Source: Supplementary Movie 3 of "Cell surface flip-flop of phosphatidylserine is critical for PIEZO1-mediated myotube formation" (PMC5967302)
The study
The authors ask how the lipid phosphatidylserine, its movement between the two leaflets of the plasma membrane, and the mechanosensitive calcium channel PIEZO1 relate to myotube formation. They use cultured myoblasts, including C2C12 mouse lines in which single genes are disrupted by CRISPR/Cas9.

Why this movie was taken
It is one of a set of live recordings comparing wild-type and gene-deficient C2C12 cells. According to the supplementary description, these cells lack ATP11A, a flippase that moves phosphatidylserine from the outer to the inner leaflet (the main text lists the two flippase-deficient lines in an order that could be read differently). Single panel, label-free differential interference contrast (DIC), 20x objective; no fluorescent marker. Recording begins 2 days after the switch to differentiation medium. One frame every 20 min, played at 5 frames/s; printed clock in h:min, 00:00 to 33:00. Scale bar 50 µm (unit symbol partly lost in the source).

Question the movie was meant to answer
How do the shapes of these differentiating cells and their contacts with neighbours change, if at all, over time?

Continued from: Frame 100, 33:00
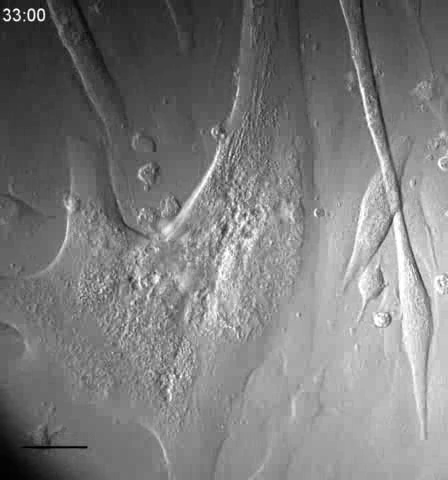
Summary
Myoblasts build myotubes by aligning, adhering and merging membranes; actomyosin tension between adhesions then shapes the syncytium. DIC shows outlines and granular cytoplasm, with only occasional ring-like bodies that may be nuclei, and no lipid, calcium or actin, so mechanisms here are inferred. At 00:00 two large, elongated cells, probably already multinucleated, lie apart. The broad one's lamella touches the other's flank by 01:40, and their boundary disappears between 03:00 and 03:20, the clearest likely fusion. The merged cell flattens into a many-armed sheet by 05:20 and spreads until about 17:20, when it is roughly 160 µm across. It then partly contracts: cytoplasm gathers into thick masses, and its lobe toward the bundle lets go between 25:00 and 25:40. From about 30:00 granular cytoplasm flows outward again, and the sheet is still changing at 33:00. Most other contacts stay bounded or reverse. A spindle cell, most likely the small one covered by the hub at about 05:20, re-emerges by 12:00-13:00, is enclosed and overlapped again, and leaves separate at about 23:20. A slender bundle myotube loses its distal anchor at 28:20-28:40, recoils, then re-extends.

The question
The movie partly answers it. Cell shape clearly changes: the elongated cells of 00:00 give way to a branched sheet by 05:20, a broad one at 17:20, a contracted one at 26:00 and renewed outflow by 33:00. Contacts change too, but one tip-to-flank merger (03:00-03:20) is the only strongly supported fusion. A merger with the left-hand myotube, the pointed spindle cell lost in the hub by 13:00 and two spindle cells sharing an outline from about 30:20 remain uncertain. Spreading is not universal, since the bundle myotube stays slender. In the wild-type movie of the same set, tubes stay roughly parallel and mostly under about 50 µm wide through 23:20, although one broadens and forks; the CDC50A- and PIEZO1-deficient movies also form broad sheets. That fits a shared failure to hold a slender shape, but each is one field and the wild-type one is more densely packed with aligned cells. In another laboratory's ATP11A-deficient C2C12 clones, most myotubes were long and parallel and fewer than half were abnormal syncytia, with an effect of passage number (PMC10405909). The movie cannot show whether phosphatidylserine, PIEZO1 or calcium is involved. That needs rescued cells, many fields and several clones.

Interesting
First, the escaped spindle cell stayed separate despite hours of overlap with the syncytium. Contact is therefore insufficient here; the cell may lack fusion competence, or the two may have been stacked without proper adhesion. I am confident of separateness from 12:00, less of the cell's identity before then, and not of the cause. Mixed cytoplasmic labels plus Myomaker, Myomixer and myogenin reporters would test this.

Second, granular cytoplasm moves in and out of the hub partly independently of the adherent edge, notably at 29:20 and 30:00-33:00. Local cortical tension may pump it. The redistribution is clear; the cause is a guess. Myosin and calcium imaging with local blebbistatin would test it.

Third, large recoils are followed by re-extension in a long spindle cell (about 90 µm, 11:00-11:20, after which it rounds up and migrates) and in the bundle myotube (about 120 µm, 28:20-28:40). Stored tension with surviving protrusive machinery fits well; I am fairly sure of release, less of adhesion failure as its trigger. Laser cutting, traction force microscopy and paxillin imaging, compared with wild-type, would test this.

